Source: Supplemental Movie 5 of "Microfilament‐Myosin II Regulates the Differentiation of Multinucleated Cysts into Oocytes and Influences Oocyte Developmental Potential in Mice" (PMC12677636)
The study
The authors examine multinucleated cysts, large germ cell structures with 2-4 nuclei, in ovaries of fetal and newborn ICR mice, and test what actin microfilaments and myosin II do as oocytes form.

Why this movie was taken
Cysts judged to be expelling a remnant (a residual body) were isolated from digested ovaries and watched live in culture medium. The movies compare control medium with medium containing cytochalasin B (depolymerises actin) or jasplakinolide (stabilises actin). This one appears to be the untreated control; that is inferred from the order in which the text cites the movies, as the caption gives only the number. It is a single panel of many separate cells and smaller bodies, apparently transmitted light with no fluorescent marker described. Red arrows in the opening frame point to two of the cells; their meaning is not explained. Ovary age, frame interval, total duration and scale are not stated.

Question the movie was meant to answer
How, if at all, do the outline of these cysts and the portion being expelled change over time in control medium, as a reference for the drug-treated movies?

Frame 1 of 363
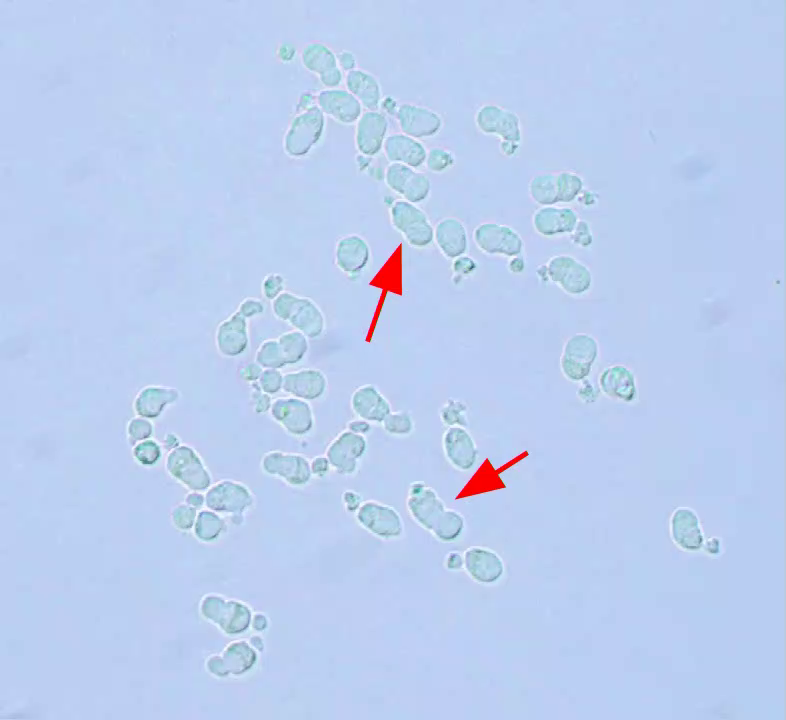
These are germ cells from a fetal or newborn mouse ovary, picked because they seemed to be caught partway through becoming oocytes. In mouse ovaries, sister germ cells stay joined after incomplete divisions, and a widely held model says that some pass cytoplasm and organelles to the future oocyte while the donors shrink and die (reviewed in PMC9708067). That model is contested: recent live imaging found no detectable passage of mitochondria or centrosomes between germ cells (PMC13226715). The authors study cysts with two to four nuclei in a common structure, which would have to keep one portion and expel the rest as a residual body. A cortex of actin filaments pulled by myosin II is the obvious candidate for squeezing and pinching off that remnant, much as in cytokinesis. Untreated cysts, as these appear to be, show what an intact cortex does.

At the start, most cysts are ovoid or waisted rather than round, which suggests uneven cortical tension. Many carry a small body at one end, smooth in some and lumpy, like a blebbing or fragmenting cell, in others. One arrowed cyst has a deep waist between two broad lobes and a small dark knob at its far end; the other is only slightly indented. Without a membrane or nuclear marker, a waist could be constriction or two cells adhering, and an attached body could be a remnant or a dying neighbour. A single frame cannot say whether any waist is tightening.

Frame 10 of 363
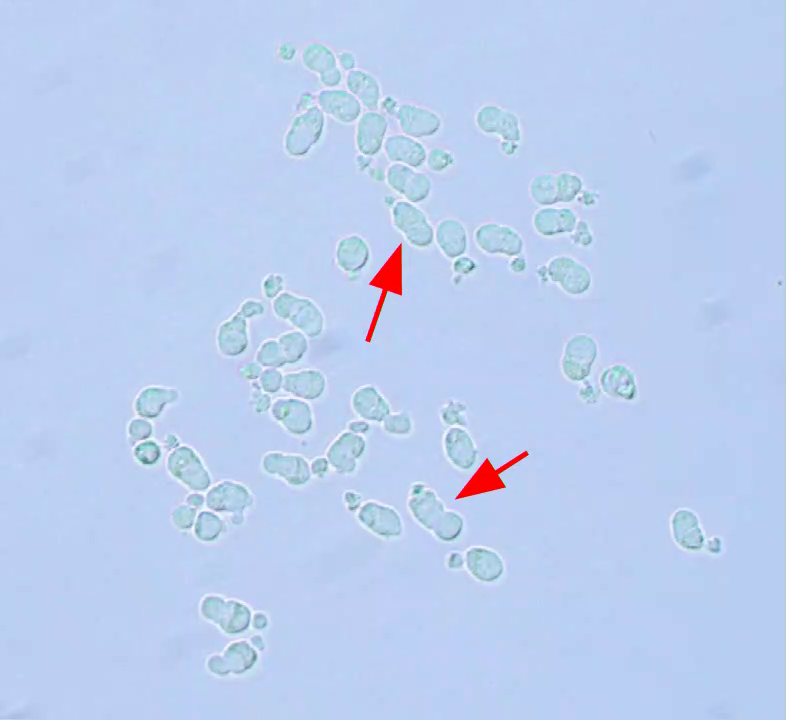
The cysts hold their shapes over this interval, with no resolved step of expulsion. The deeply waisted arrowed cyst keeps both lobes and its small end knob, the other arrowed cyst keeps its shallow indentation, and the attached bodies elsewhere stay at the same ends of their neighbours. Slight differences in outline are no larger than the variation between adjacent frames.

The waists therefore persist at least briefly in isolated cells, without quickly relaxing into spheres. A cortex under tension, internal structures or adhesion between two cells could each maintain them, so stability alone does not demonstrate actomyosin contraction. The lumpy bodies also show no clear cycle of bleb growth and retraction, which leaves open whether they are quiet remnants or dying fragments. Because the frame interval is unknown, this could be too short a window to reveal slow constriction.

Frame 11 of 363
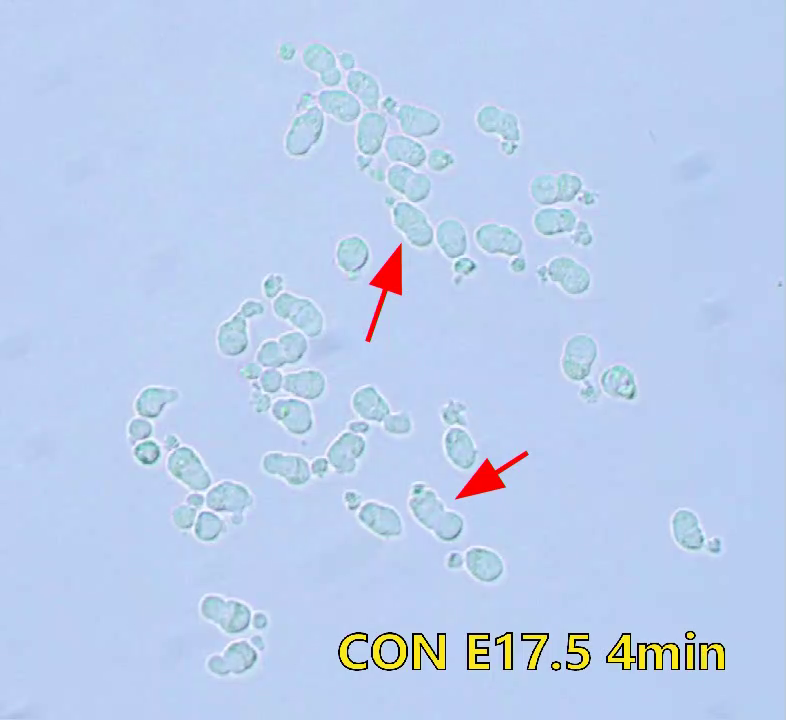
The cysts have not changed shape here. Both arrowed cysts keep their indentations, the deeply waisted one keeps its end knob, and neighbouring attached bodies stay in place. What is new is the label, "CON E17.5 4min", which confirms that these are untreated controls and shows that the ovaries are fetal, about two days before birth.

At that age, other work places mouse germ cells in meiotic prophase. Sister cells are still connected, and one study reports that their connections widen around E17.5, enough for large organelles to pass (PMC8249907), although live imaging from E16.5 to birth detected no such passage of mitochondria or centrosomes (PMC13226715). Waisted cysts and attached bodies could fit either view, since nothing visible yet shows that material is being moved or expelled.

The "4min" may be elapsed time or the length of the recording. If it is a clock and began at the first frame, the waists have held for minutes, which would suit slow constriction or a stable junction better than rapid pinching, but the label alone does not settle this.

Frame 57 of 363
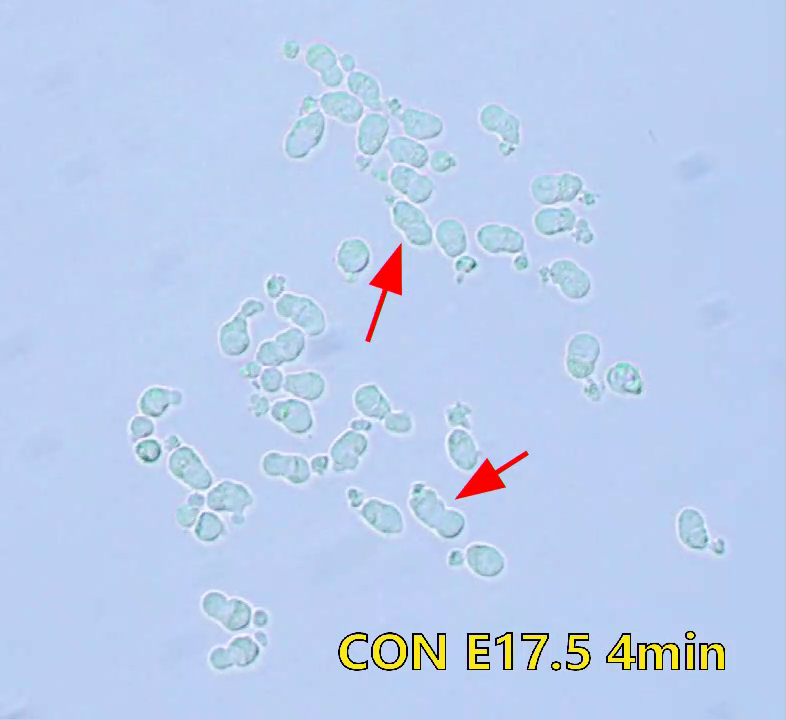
Several cysts now push out or enlarge a smooth lobe at one end, the first clear remodelling here. In the hooked cyst at the left edge of the group, the curved extension becomes a separate round knob while the main body rounds. The lowest cyst lengthens as its end lobe grows, its length-to-width ratio rising from about 1.7 to 1.9, and the topmost cyst's small lobe enlarges. In the two-part cyst to the left of the deeply waisted arrowed one, the blunt end swells. A lumpy cyst beside it gains a second small lobe at its lower edge. The outlined areas of the lowest, hooked and two-part cysts stay nearly constant, so the lobes probably fill with material from the rest of the same cyst.

Cortical tension from actin and myosin II could drive this, either by squeezing cytoplasm through a narrow neck or by bulging a weak patch of cortex outward like a slow bleb. Two adhering cells rounding up could look similar.

The lumpy body on the ovoid cyst near the deeply waisted one already had projections at the start and only rearranges them. Both arrowed cysts keep their waists without tightening, and no body detaches.

The label still reads "4min", so it is not a running clock; it probably gives the recording length.

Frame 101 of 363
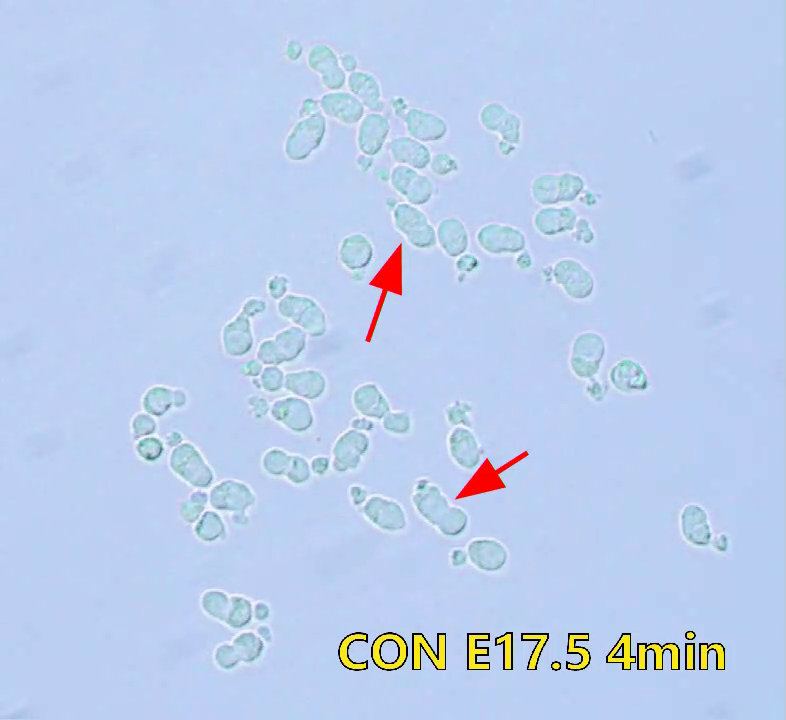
Lobe growth continues and a clear neck now forms, the strongest hint so far of active constriction. The two-lobed cyst to the left of the deeply waisted arrowed one changes most: its blunt end gradually becomes a large round lobe, the notch beside it deepens, and the grainier other part becomes smaller. Its total outline keeps nearly the same area, so material is probably moving into the round lobe as the neck forms. The hooked cyst's knob also becomes rounder and better set off, and one cyst in the upper cluster begins to put out a small knob at its lower end.

A band of actin and myosin II tightening at the neck would explain this, as in a cleavage furrow, with each lobe rounding under its own cortical tension. Slight rotation or refocusing could also expose an existing cleft, and two adhering cells could round up against each other. Not every cyst narrows: the two-part cyst at the top of the central group stays a smooth ovoid with only an internal boundary. The arrowed cysts show no clear tightening.

The star-like body keeps its projections, so it shows no completed bleb cycle. In the lower-left cluster, a pale round cell beside the large irregular one is becoming lumpy, which fits blebbing or fragmentation. No lobe separates.

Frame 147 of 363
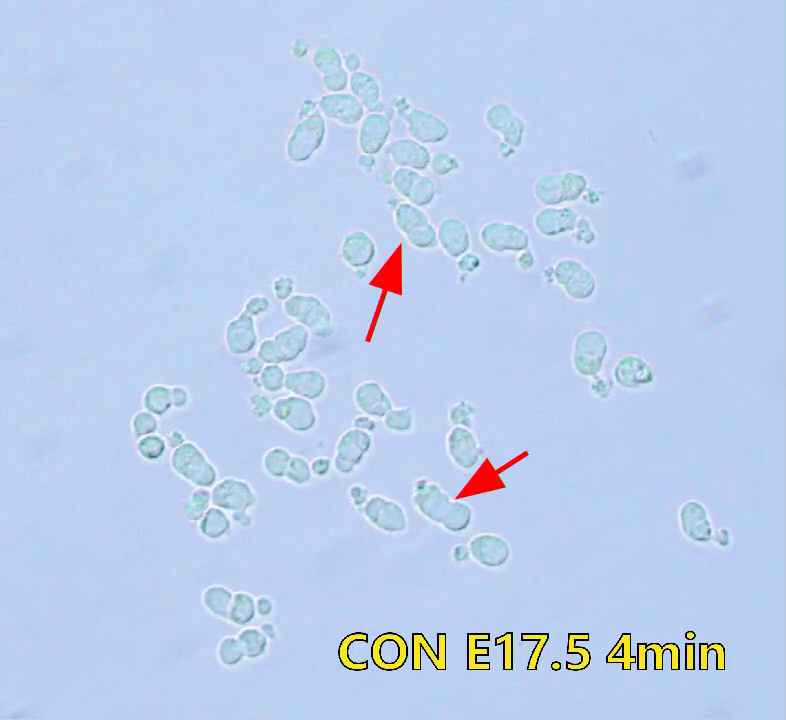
Necks sharpen in cysts that had already begun to form lobes, which makes local constriction more plausible than a chance change in one cell's orientation. The lowest cyst changes most clearly: its end lobe keeps growing until two rounder lobes of similar size meet at a narrow neck. The topmost cyst, already waisted, rounds its lower lobe, and the lumpy cyst in the central group gathers two small bulges into one distinct end lobe. In the upper cluster, the small knob that recently appeared on one cyst becomes rounder.

This slow, graded change fits a cortical band of actin and myosin II shrinking while tension rounds the lobes. Which portion would be expelled is unclear: the lowest cyst's lobe and the one on the two-lobed cyst are smooth and have grown, while the parts they grew from are grainier, so the lobe is not obviously the remnant. Without nuclear or membrane markers I cannot tell a narrowing cyst from two adherent cells rounding up, and some rolling remains possible.

Both arrowed cysts hold their waists without clear further tightening, so constriction is not synchronous. The pale round cell in the lower-left cluster becomes grainy and ragged, probably blebbing or fragmenting. The hooked cyst's knob stays attached, and no lobe detaches: narrowing has not reached abscission.

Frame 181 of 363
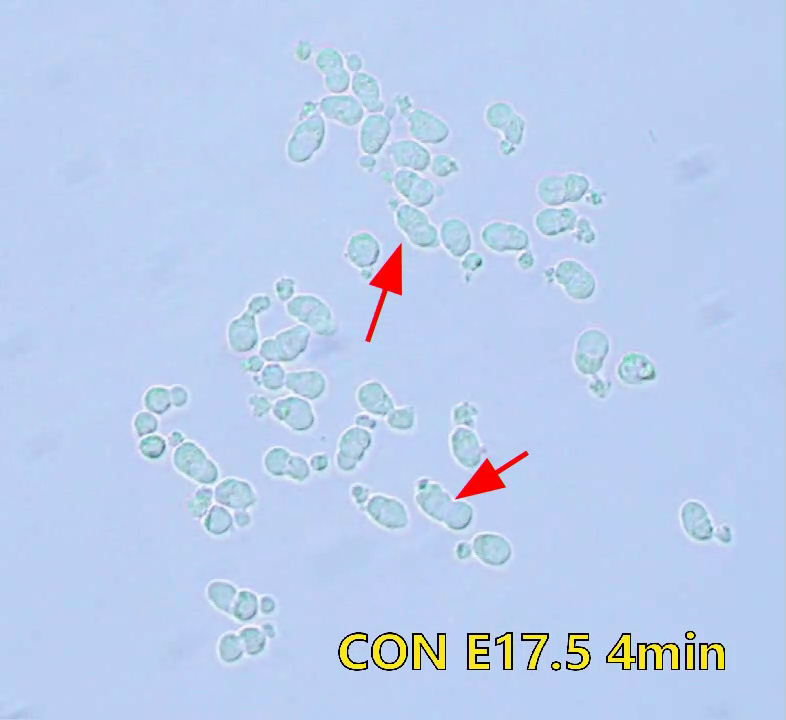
The narrowed cysts mostly hold their new shapes, so constriction seems to have slowed or paused short of abscission. The two-lobed cyst left of the deeply waisted arrowed one keeps its neck, and so do the lowest cysts. This persistence argues against a passing wobble, but not against a stable turn or two adhering cells. The arrowed cysts show no clear further tightening. The hooked cyst is an exception: its knob keeps growing and its outline lengthens, with the boundary to the main body still in place.

In the lower-left cluster, the large irregular cell keeps its pointed corner, and the small elongated body at its tip becomes a single rounder knob. Cortical tension rounding a small cytoplasmic portion could produce this, and it would resemble an early remnant. It could also be two small overlapping fragments moving into line. The link between the pointed corner and the knob is too thin here to tell whether they are still joined. The grainy cell on the cluster's other side stays irregular, so rounding is local to particular bodies. No lobe of a cyst is clearly released.

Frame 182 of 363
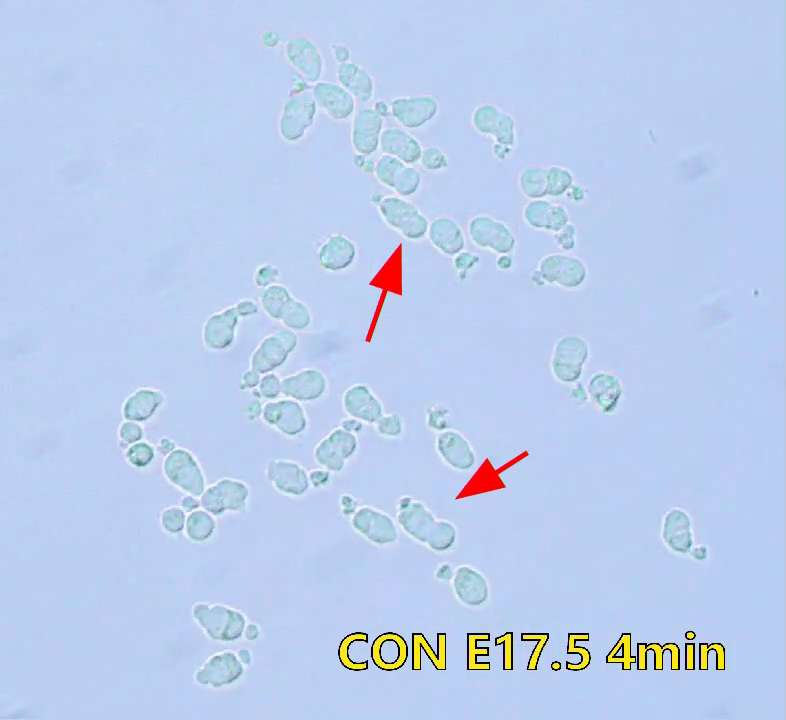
Nothing here can be read as one biological step. Nearly every cyst changes position and outline between two consecutive frames, too abruptly and widely for cortical remodelling, so this is almost certainly a cut in the recording.

The cysts are now less lobed than in any frame shown so far, including the first. The two-lobed cyst left of the deeply waisted arrowed one is a single ragged ovoid, the topmost and lowest cysts lack distinct lobes, the hooked cyst has only a blunt point, and the large lower-left cell is ragged without its separate knob. The pale cell that had become grainy and lumpy there is a smooth round body. The cells have also shifted back against their slow drift, past where they began. This is therefore not a replay of the frames already seen. It most likely shows an earlier part of the same recording, although a later state with relaxed necks is not excluded.

If it is earlier, the cysts formed their lobes from ragged or tapered outlines before the opening frame, and the contrast supports net lobe growth and narrowing. It also suggests that some smooth cells go on to bleb or fragment. The deeply waisted arrowed cyst keeps its waist and knob in both states.

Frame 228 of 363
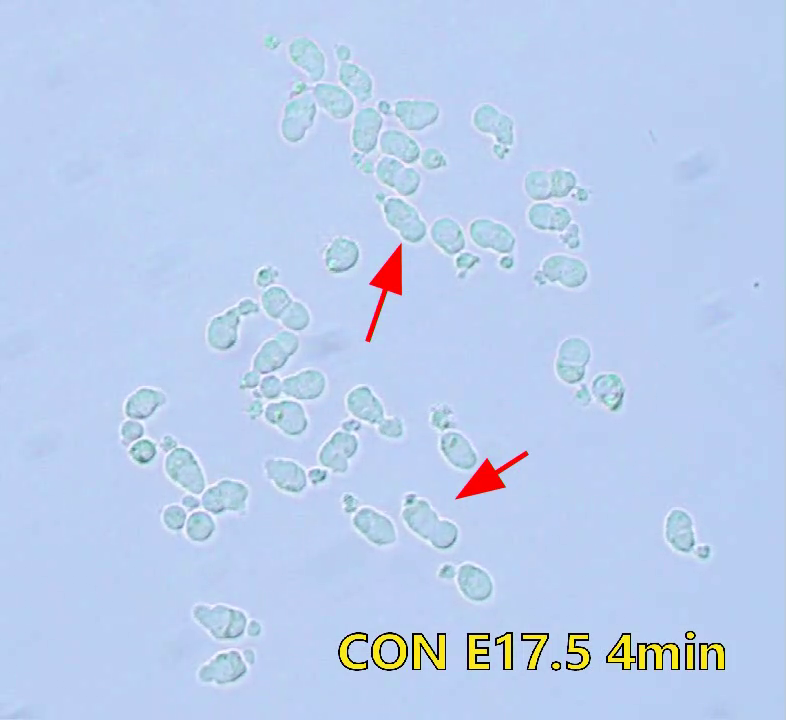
The cysts change little after the cut, with only the first signs of lobes. The cyst left of the deeply waisted arrowed one begins to draw its ragged end into a small tip, and in the lowest cyst two small bulges at one end gather into a blunt lobe. One cyst at the left of the upper cluster has a scalloped side that becomes slightly smoother. The hooked cyst keeps its blunt point with no separate knob. Such slow smoothing fits a cortex pulling in small surface irregularities and gathering them into one bulge, though slight turning could contribute.

These forms do not match the opening frames, and they move toward them, which supports an earlier part of the recording. The apparent relaxation at the cut should then not be read as biology.

In the two-part cyst on the right, beside the mottled round cell, the upper lobe looks slightly rounder and the notch at the internal boundary becomes a little clearer. Local actomyosin tension could sharpen a partition there, but two adhering cells rounding up, or a slight turn, would look alike. The deeply waisted cyst holds its neck and end knob. The lumpy body near it keeps several projections. No portion is released.

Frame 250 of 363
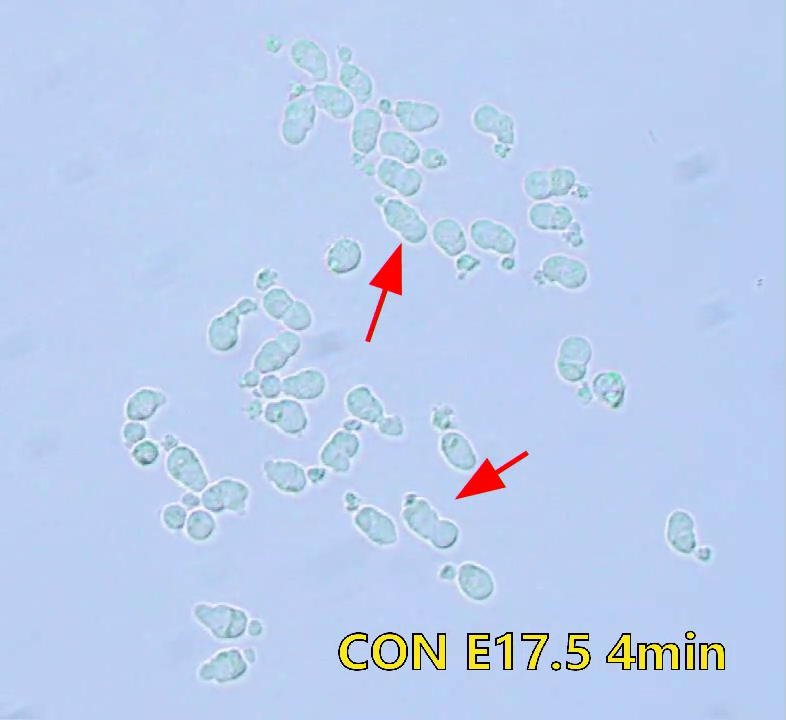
The cysts mostly hold their shapes, with only slight local remodelling and no expulsion. The cyst left of the deeply waisted arrowed one lengthens a little further as its ragged end tapers, too small a change over this interval to count as constriction by itself. Both arrowed cysts keep their waists, and the hooked cyst keeps its blunt point without a separate knob, so any actomyosin tension here is holding these shapes rather than visibly tightening them.

The isolated round cell below the upper arrowed cyst keeps small bumps along its upper edge and a bright granule close to its surface on the opposite side. Bumps like these fit minor blebbing, but none clearly grows or retracts. The star-like body near the deeply waisted cyst also keeps its projections. The small attached bodies remain with their neighbours.

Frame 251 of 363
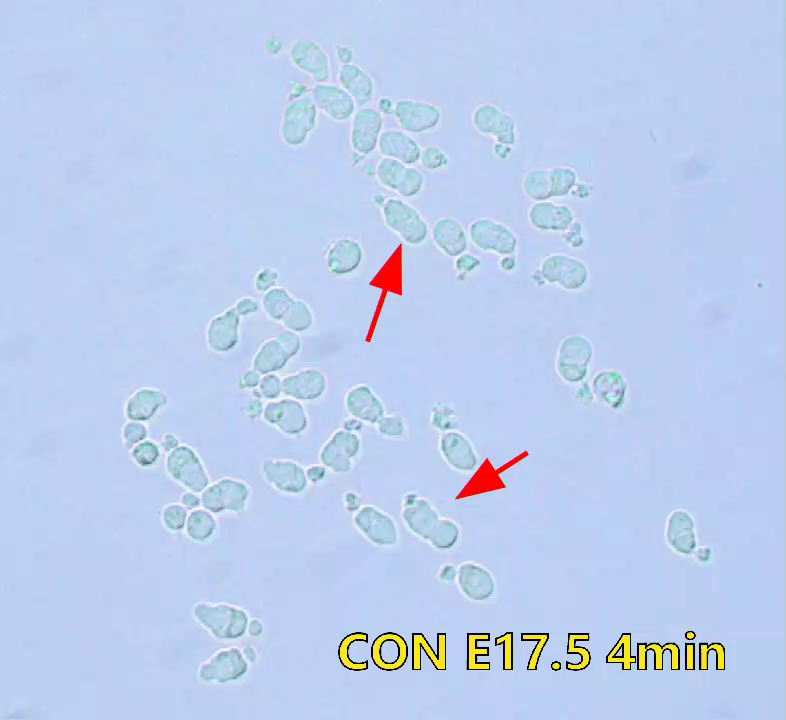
The cysts do not visibly change across this single frame step: both arrowed cysts keep their waists, the paired lobes above and to the left of the upper arrowed cyst stay joined, and the small bodies remain beside the same neighbours. Whatever supports these necks, whether cortical actomyosin, a stable junction or adhesion between two cells, holds them without a rapid step of pinching or release.

Fine surface detail does sharpen or fade everywhere at once, including internal boundaries and the bumps on the isolated round cell. Independent cells would not do this together, so it is a change in image detail and not blebbing or partitioning. Narrowing in these cysts is better judged from gradual changes over many frames.

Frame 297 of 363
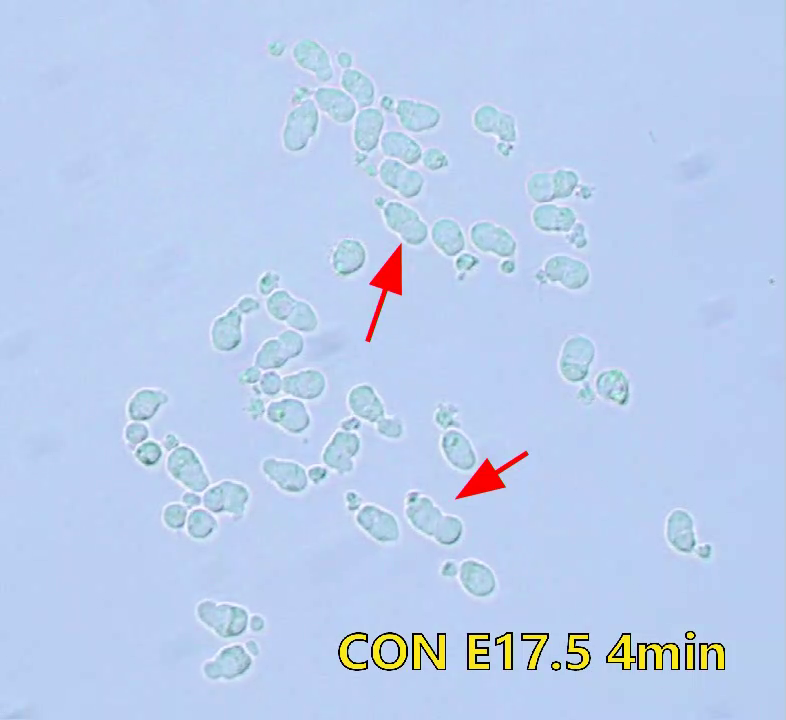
Lobes now form in several cysts. In the central cluster, one cyst gradually turns its smaller upper end into a rounder, larger lobe and deepens the notch beneath it. The cyst left of the deeply waisted arrowed one draws its ragged end into a smooth tapered lobe, its length-to-width ratio rising from about 1.7 to 1.8 while its area hardly changes. The lowest cyst resolves a small lobe beside a rounder main one, and the topmost cyst gains a small lobe at its lower tip. A cortical band of actin and myosin II, with tension pushing cytoplasm into each lobe, would explain this; two adherent cells rounding up or a slight turn also could.

The changes are not all in one direction. In the two-part cyst at the top of the central group, the lower lobe becomes tapered and the outer notch shallower, which could be relaxation or a turn. In the lower-left cluster, the large irregular cell draws part of its ragged edge into a short point.

These shapes have not been shown before in the movie and lead toward those of the opening frame, again as expected if this stretch comes earlier in the recording. The arrowed cysts keep their waists. The attached bodies stay with the same neighbours through a small shared drift, and none is released, so narrowing still stops short of abscission.

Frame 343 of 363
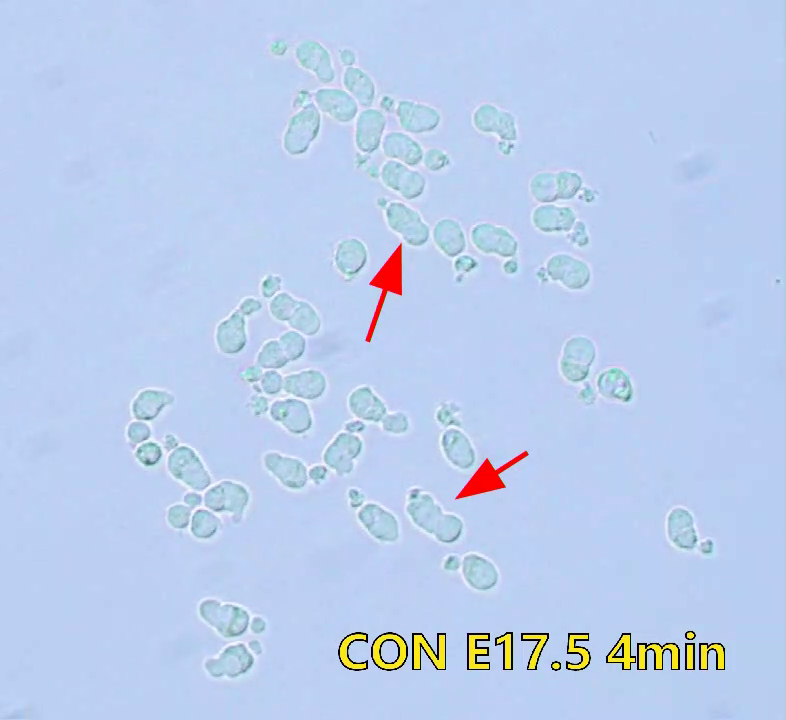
Lobes become better defined, and the two-part cyst at the top of the central group recovers its form: its tapered lower end gradually rounds and the inner notch deepens, leaving two lobes joined by a broad neck. An actomyosin band drawing inward around the cyst could do this, although two adherent cells rounding up, or a slight turn, could look the same; since this cyst had two rounder lobes before, a turn is a real possibility. The cyst below it rounds both lobes further, and the topmost cyst's small end lobe becomes more distinct.

The large irregular lower-left cell draws its point into a thin tail with a small swelling at the tip. Uneven cortical contraction could shape this, and the tail looks like a forerunner of the small knob seen beside this cell in the opening frames. The isolated round cell also shows a small bump at its base, next to its bright granule, where none was clear before. It may be a bleb or a small portion being pushed out, or the granule side turning into profile.

Both arrowed cysts keep their waists without clear further tightening. The attached bodies remain with their neighbours, so no remnant is released.

